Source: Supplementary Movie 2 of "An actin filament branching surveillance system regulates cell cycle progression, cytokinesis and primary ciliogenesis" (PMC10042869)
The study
The authors work on OFD1, a protein of centrioles and centriolar satellites, in cultured human cells. They deplete it or block its interactions and examine the actin cytoskeleton, the cell cycle and primary cilia.

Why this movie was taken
It shows living hTERT-RPE1 cells (non-transformed human cells) transfected with siRNA against OFD1, together with EGFP-OFD1 and RFP-LifeAct; Supplementary Movie 1 is the control-siRNA counterpart. Red is RFP-LifeAct, which labels F-actin. Green is EGFP-OFD1, which serves to locate the centrosomal region; the text does not say whether this construct resists the siRNA. Layout: top left, merge; top right, LifeAct alone; bottom left, OFD1 alone; bottom right, blank. Laser scanning confocal; 10 frames. The methods give one image every 10 s for F-actin and OFD1 imaging; no clock is printed. Scale bar 10 µm (printed as "10 µM").

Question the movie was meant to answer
How is F-actin distributed around the centrosomal region, and elsewhere in the cell, after OFD1 siRNA, and does it change over time?

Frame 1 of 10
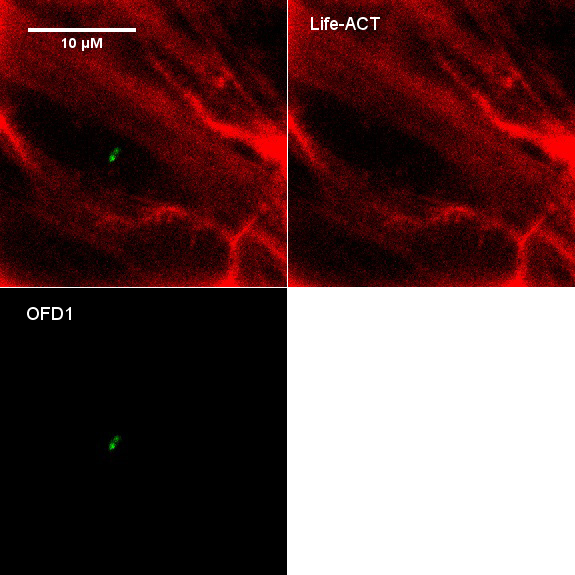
The centrosome, a pair of centrioles with surrounding pericentriolar material and satellites, is best known for organising microtubules, but in other cells it also nucleates F-actin through Arp2/3, with satellite proteins such as PCM1 contributing. That local actin pool influences ciliogenesis and how firmly the centrosome is held near the nucleus. Most of a cell's actin lies elsewhere, in cortex, contractile bundles and protrusions. This experiment asks whether an RPE1 cell treated with OFD1 siRNA still maintains actin around its centrosome, and how its other actin networks behave over about 90 s.

At the start, EGFP-OFD1 marks a compact body about 1.5 µm long with two unequal lobes, probably two neighbouring centrioles with some satellites. It lies in an elongated, LifeAct-poor region, and no actin focus or halo stands out around it. That region may be the nucleus with the centrosome above or below it, so the low signal alone cannot prove that centrosomal actin was lost; the control movie is needed. F-actin is instead concentrated in thick bundles, a dense accumulation where they converge, a branched, probably cell-border structure, and an arc bearing short spikes, perhaps a ruffle. The visible EGFP-OFD1 also means that some tagged protein is present despite the siRNA.

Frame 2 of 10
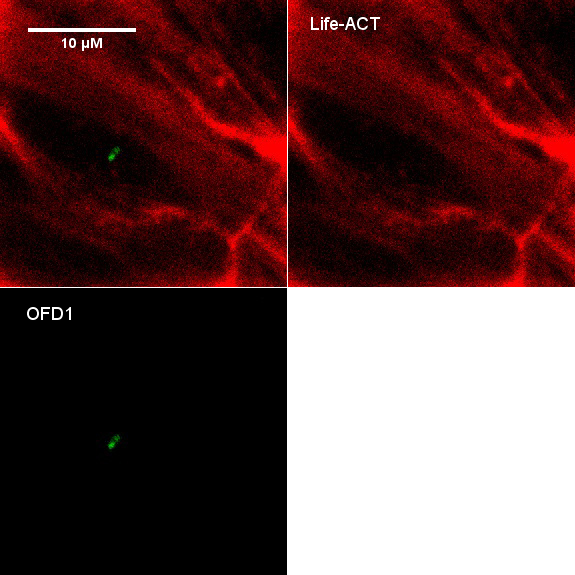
The cell's peripheral actin is remodelling within about 10 s, while its thick bundles and centrosome stay almost unchanged. The spiked arc flattens, its comb of short projections becomes less distinct, and a fine spike beside it fades. That speed fits a ruffle or small protrusive edge, where filaments probably assemble at the membrane and are severed and recycled within seconds, although a fold tilting out of the thin confocal section would look similar. One arm of the branched border structure also broadens, perhaps as neighbouring membranes shift. The thick bundles and their dense convergence hold their positions, as expected of crosslinked, myosin-bearing actin under tension.

The EGFP-OFD1 body remains compact and nearly stationary, and LifeAct still forms no halo around it. A faint LifeAct speck about 1.5 µm away, weaker at the start, now rises clearly above the noise. It could be a small actin patch or an actin-coated vesicle. It is a single point beside the OFD1 body rather than actin gathered around it, so it is not good evidence of a centrosomal actin pool. RFP-LifeAct can therefore report fast actin changes in this cell, but no build-up is seen at the centrosome so far.

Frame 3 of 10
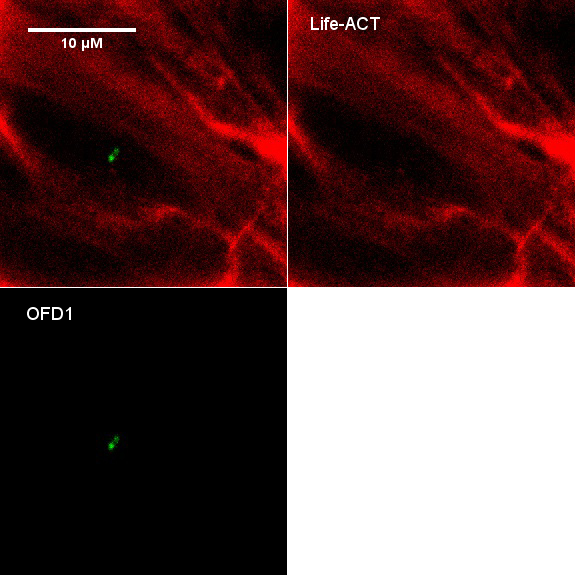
The probable ruffle keeps reorganising: its LifeAct signal, spread along a flattened arc 10 s ago, now gathers into a shorter, humped crest while the actin tailing off on either side becomes fainter. Local assembly with disassembly next to it would produce this, and so would a membrane fold moving through the focal plane. The branched border structure, which had broadened, is somewhat slimmer again, so that change was probably a fluctuation rather than lasting growth. A rounded actin spot among the cables beyond the thick bundle keeps its strength, so it is more stable than the margin. The bundles and their dense convergence hold their place.

EGFP-OFD1 remains a stronger and a weaker lobe about 0.75 µm apart, without moving away, which fits a tethered pair of centrioles. In other RPE1 cells, OFD1 sits at the distal end of both centrioles as well as on satellites (PMC9484695). The faint LifeAct speck beside it recurs in nearly the same place, so it is a persistent structure, such as a small actin patch or vesicle. It is separate from the OFD1 body, which still lacks an actin halo.

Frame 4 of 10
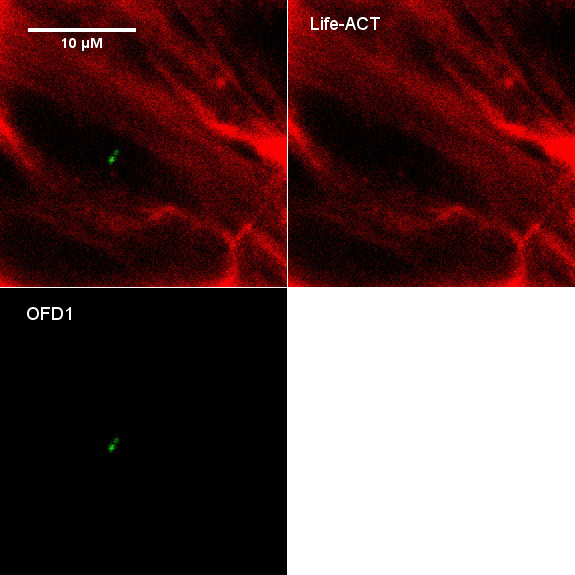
The fine actin keeps turning over while the contractile scaffold stays in place, still with no sign of actin gathering at the centrosome. The probable ruffle sharpens into a narrow, bent crest, with fainter strands trailing from it, as filaments drawn together or a fold steepening in the focal plane would look. The border structure's short arm also becomes crisper, while the faint extension beyond its tip fades.

Among the cables, the rounded actin spot persists at nearly unchanged strength. It may be an actin-coated vesicle or a small patch. The thick bundle's thinner end looks about a tenth weaker while its anchored end stays strong, which could be a small focus shift as easily as filament loss.

The EGFP-OFD1 body shifts by only about 0.2 µm, and its two lobes move together with the same spacing, as a tethered centriole pair would. The weaker lobe dims, perhaps from a slight focus change. The LifeAct speck reappears nearby, still as an isolated point.

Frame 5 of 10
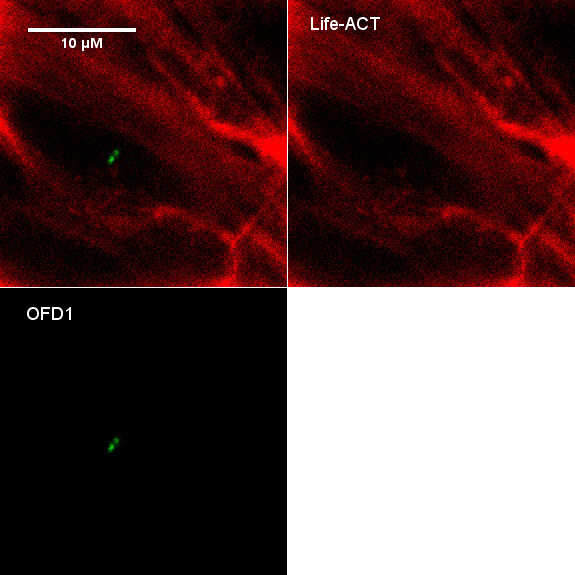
The border actin now reads as a thin, continuous three-way line, as expected where the cortices of neighbouring cells meet. A faint strand continues from its short arm roughly 2 µm toward the dense convergence, and its stem narrows from about 1.1 to 0.8 µm. New filament growth could cover that distance only if fast, and a faint extension was there before, so the membrane contact has more likely straightened or moved into the focal plane. The probable ruffle relaxes from a bent crest into a smoother one with a blunt end. Its fainter flank leads to the three-way point, so both may belong to one cell margin.

The thick bundle's thinner end weakens no further, but it does not clearly regain what it lost, so focus shift and filament loss both remain possible. The rounded actin spot among the cables persists.

EGFP-OFD1 keeps its two lobes and their spacing, and the weaker one brightens again without the body moving, which favours a brief focus change over loss of protein. The neighbouring LifeAct speck is as strong as before but more drawn out, and still no actin builds up around the OFD1 body.

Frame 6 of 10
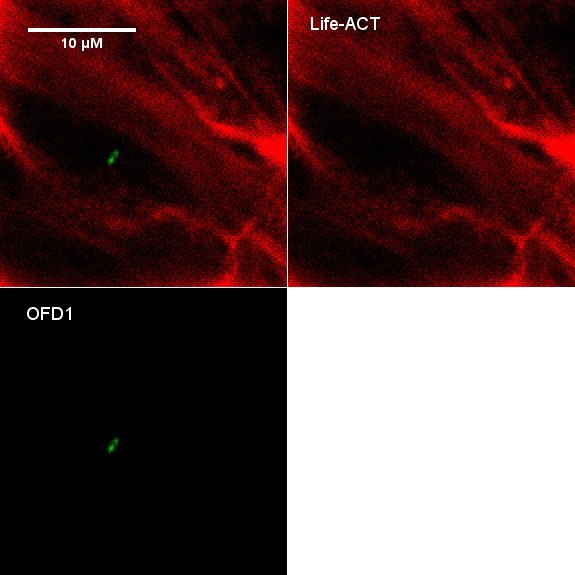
The border actin loses the reach it had just gained. The thin extension toward the dense convergence fades into diffuse signal within 10 s, leaving a short, thick arm at the three-way point, and the stem widens and weakens. Such quick reversal supports a membrane contact tilting through the focal plane and argues against an actin cable having grown, although rapid filament disassembly is not excluded. The probable ruffle bends back from a smoother crest into a small rounded arch and loses about a tenth of its peak LifeAct, beyond the general fading of the probe. This margin therefore keeps fluctuating without advancing, with actin beginning to leave the crest or the focal plane.

Beyond the thick bundle, a fine cable beside the persistent actin spot becomes more distinct, while the bundle and convergence stay anchored.

The LifeAct speck near the centrosome dims to about half but is still detectable in the same place, as a small patch losing filaments or leaving the section would. EGFP-OFD1's two lobes keep their spacing, and its immediate surroundings remain LifeAct-poor.

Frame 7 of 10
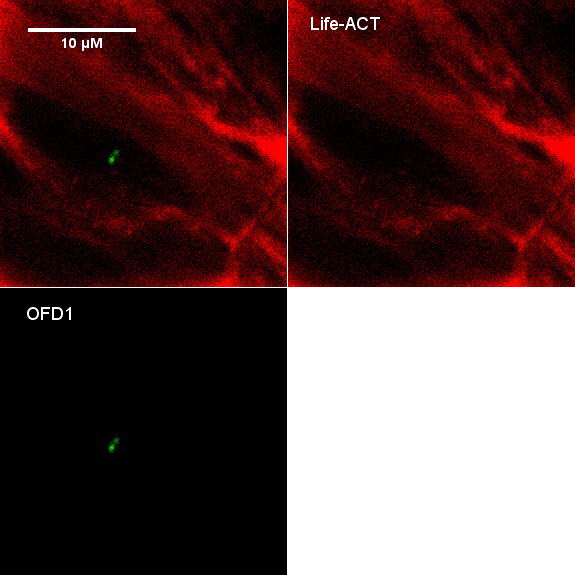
The thick bundle's actin is becoming unevenly distributed along its length. Where the bundle bends toward the dense convergence its LifeAct signal rises, while its thinner outer end falls to its weakest so far, about a fifth below the start after allowing for general fading. Myosin sliding filaments toward the anchored end could do this, but so could the outer end dipping out of the section.

The short arm of the cell border thins and straightens, and there are faint traces of a strand beyond its tip along the earlier path, close to the limit of detection. The stem below the three-way point weakens. This fits a standing membrane contact moving in and out of the section, though actin density along it may also fluctuate. The probable ruffle relaxes from a rounded arch into a lower, more diffuse crest, again without advancing. Among the cables, the rounded actin spot becomes less compact, and a second hazy patch stands out nearby, perhaps short-lived actin assembly or another vesicle.

EGFP-OFD1 keeps a strong and a weak lobe in place. The nearby LifeAct speck is slightly stronger again, but no actin surrounds the OFD1 body, even as actin elsewhere keeps changing.

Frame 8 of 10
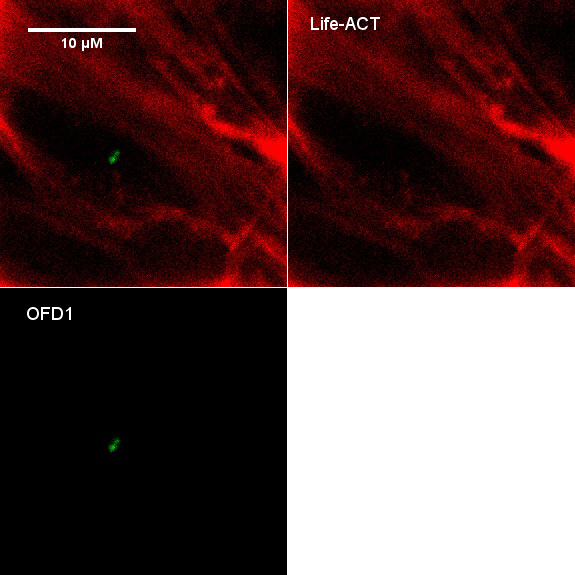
The thick bundle's actin is now concentrated at its bend, which brightens into a blunt knob, while its outer end stays weak, and the centrosome still has no actin focus. The cables beyond the bundle separate into finer strands. Myosin-driven compaction or a bundle tilting through the section would both give such a knob, and the finer cables suggest that a small focal shift contributes. The rounded spot among the cables is now an irregular patch continuous with nearby strands, so it may be a cable crossing rather than the vesicle I proposed.

The probable ruffle spreads into a low, wavy band that joins the three-way point, strengthening the idea that both belong to one cell margin. Its crest continues to lose LifeAct relative to the rest of the cell, so this is becoming more than a change of shape. The border's stem widens, to about 1.8 µm.

A faint LifeAct streak now runs between the centrosome and this margin, where the speck was. It could be a fine actin bundle or a membrane fold, but it does not surround the stationary EGFP-OFD1 body. The two OFD1 lobes overlap more and lie slightly closer, about 0.7 µm apart, as slight tilt or focus change would cause.

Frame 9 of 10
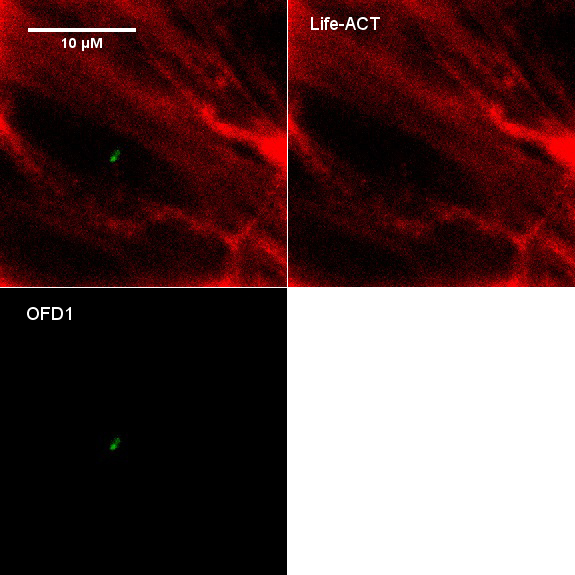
The cell margin keeps fluctuating around a fixed position while the centrosome again shows no local actin build-up. The low, wavy ruffle-like band now runs more continuously into the three-way point, consistent with one shared margin. The border's short arm becomes weaker and its stem thins again, repeating the earlier back-and-forth without net growth.

The thick bundle keeps its blunt knob and anchorage, and a fine strand can now be followed from the knob into the cables beyond. The knob is therefore probably where the bundle splays or dips out of the section rather than a free end, which weakens my suggestion of myosin-driven compaction. The irregular actin patch among those cables persists.

The LifeAct streak near the centrosome loses nearly half its strength within 10 s, so it was either short-lived or briefly in focus. The faint point that remains lies about 1 µm from the OFD1 body and does not enclose it. EGFP-OFD1's lobes now overlap so much that they are hard to tell apart, with about 0.1 µm of displacement and a spacing near 0.63 µm, consistent with a pair tilting slightly. Its surroundings stay LifeAct-poor.

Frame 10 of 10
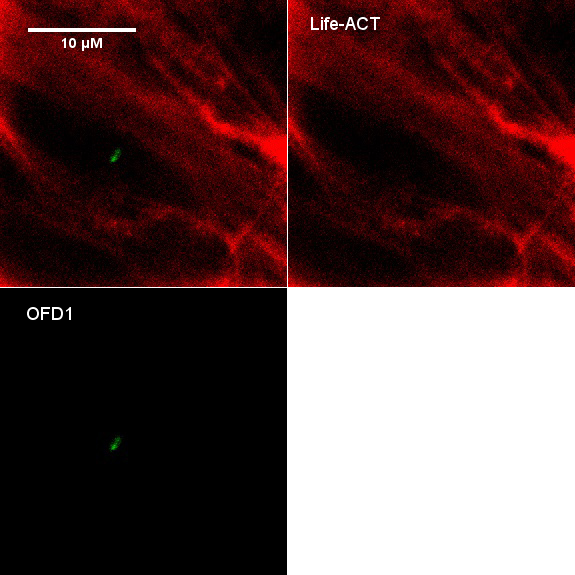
Over its last 10 s the cell keeps the same actin organisation: an anchored contractile scaffold, a fluctuating margin and no actin focus at the centrosome. The thick bundle keeps its bright bend, but its outer end regains some signal, so the blunt knob tapers into a strand leading into the cables beyond. The knob was therefore not a free end, and the "splay or dip" reading gains support. The cell margin smooths into a low arch running into the three-way point. Its crest has lost about a third of its peak LifeAct since the start beyond the probe's general fading, without the edge advancing or retreating, as a ruffle that subsides in place or tilts out of the section would. A very faint strand lies beyond the border's short arm, on the same path as before, which fits a standing contact.

EGFP-OFD1's two lobes still overlap in place, and the nearby LifeAct speck is barely above background. Across about 90 s, LifeAct immediately around OFD1 stays as low as in the darkest part of the probable nucleus, while peripheral actin remains abundant and dynamic. That is compatible with loss of a centrosomal actin pool after OFD1 siRNA, but one confocal section of one cell, possibly through the nucleus, cannot establish it.

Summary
RPE1 cells divide their F-actin among contractile bundles, a membrane-associated cortex and protrusions. Other work shows that centrosomes can also nucleate a small actin pool through Arp2/3 (PMC4802043), with PCM1 apparently anchoring its activator WASH there (PMC8047104). In this OFD1-siRNA cell, the thick bundles and their dense convergence stayed anchored for about 90 s (10 s intervals from the methods), as expected of crosslinked actin under tension. The bundle's outer end lost about a fifth of its LifeAct by 60 s, after allowing for general fading, and partly recovered by 90 s. Its bend brightened into a knob from 60–70 s, probably through tilt, splaying or local compaction.

The margin was more dynamic. A spiked, ruffle-like arc at 0 s became a humped crest by 20 s, a small arch at 50 s, a wavy band at 70 s and a low arch at 90 s, without advancing. Its crest lost about a third of its peak LifeAct beyond general fading. The border stem dimmed from 50 s. A faint strand beyond the border's short arm was strongest at the start, weakest at 50 s and close to noise later. Local turnover and movement through focus could both contribute.

EGFP-OFD1 remained a compact, nearly stationary body, probably a centriole pair, in a LifeAct-poor region. Only a faint, separate speck or streak lay nearby.

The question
Mostly yes for distribution, not for cause. F-actin is scarce around the EGFP-OFD1-marked centrosome: LifeAct within 1 µm is about 10–15% of the nearby cytoplasm's, no higher than in the darkest part of the probable nucleus. It is abundant in bundles, the convergence and cell borders. This distribution persists from frame 1 to frame 10, and no halo forms in any frame. Peripheral actin changes shape within 10–20 s (frames 1, 3, 6 and 8) but keeps its overall layout. The speck (frames 1–9, nearly gone in frame 10), drawn into a streak in frame 8, does not surround OFD1.

The control cell in Supplementary Movie 1 differs: LifeAct is roughly twice as strong within its OFD1 cluster as in the surroundings throughout. But that cluster is much larger and brighter, so the two cells also differ in OFD1 signal, and spill-over of EGFP signal is not excluded. One cell per condition does not show that OFD1 depletion caused the difference. That needs more cells, z-stacks and a measure of depletion, since tagged OFD1 is still present and the LifeAct-poor region may be nucleus.

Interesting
1. The two unequal EGFP-OFD1 lobes stay about 0.75 µm apart to 60 s, then overlap more, at 0.63–0.68 µm, from 70 s. A tethered centriole pair that tilts would do this; focus, fading and noise could too. By contrast, in Supplementary Movie 4 an OFD1 body in an EGFP-OFD1-expressing cell splits within 90 s. Confidence is moderate for a pair, low for tilting. Fast z-stacks with centrin and a distal-appendage marker would test it.

2. A faint LifeAct speck lies about 1.5 µm from OFD1 in frames 1–7, halving at 50 s, stretching into a streak at 70 s and fading by 90 s. It could be an actin-coated vesicle, a fine bundle or a membrane fold. Confidence is high that it is real, but low for its identity; a similar speck sits elsewhere on the edge of the LifeAct-poor region, so it need not be centrosomal. Membrane and vesicle markers, with Arp2/3 inhibition by CK-666, would help to separate these.

3. The ruffle-like crest loses actin steadily while its edge stays put, and the adjoining margin toward the three-way point strengthens slightly late on. Actin may be redistributing along one margin, or the fold may be tilting out of the section. Confidence is moderate for the decline, low for its cause. A membrane marker in z-stacks would separate these, and photobleaching LifeAct-labelled or tagged actin would measure turnover.

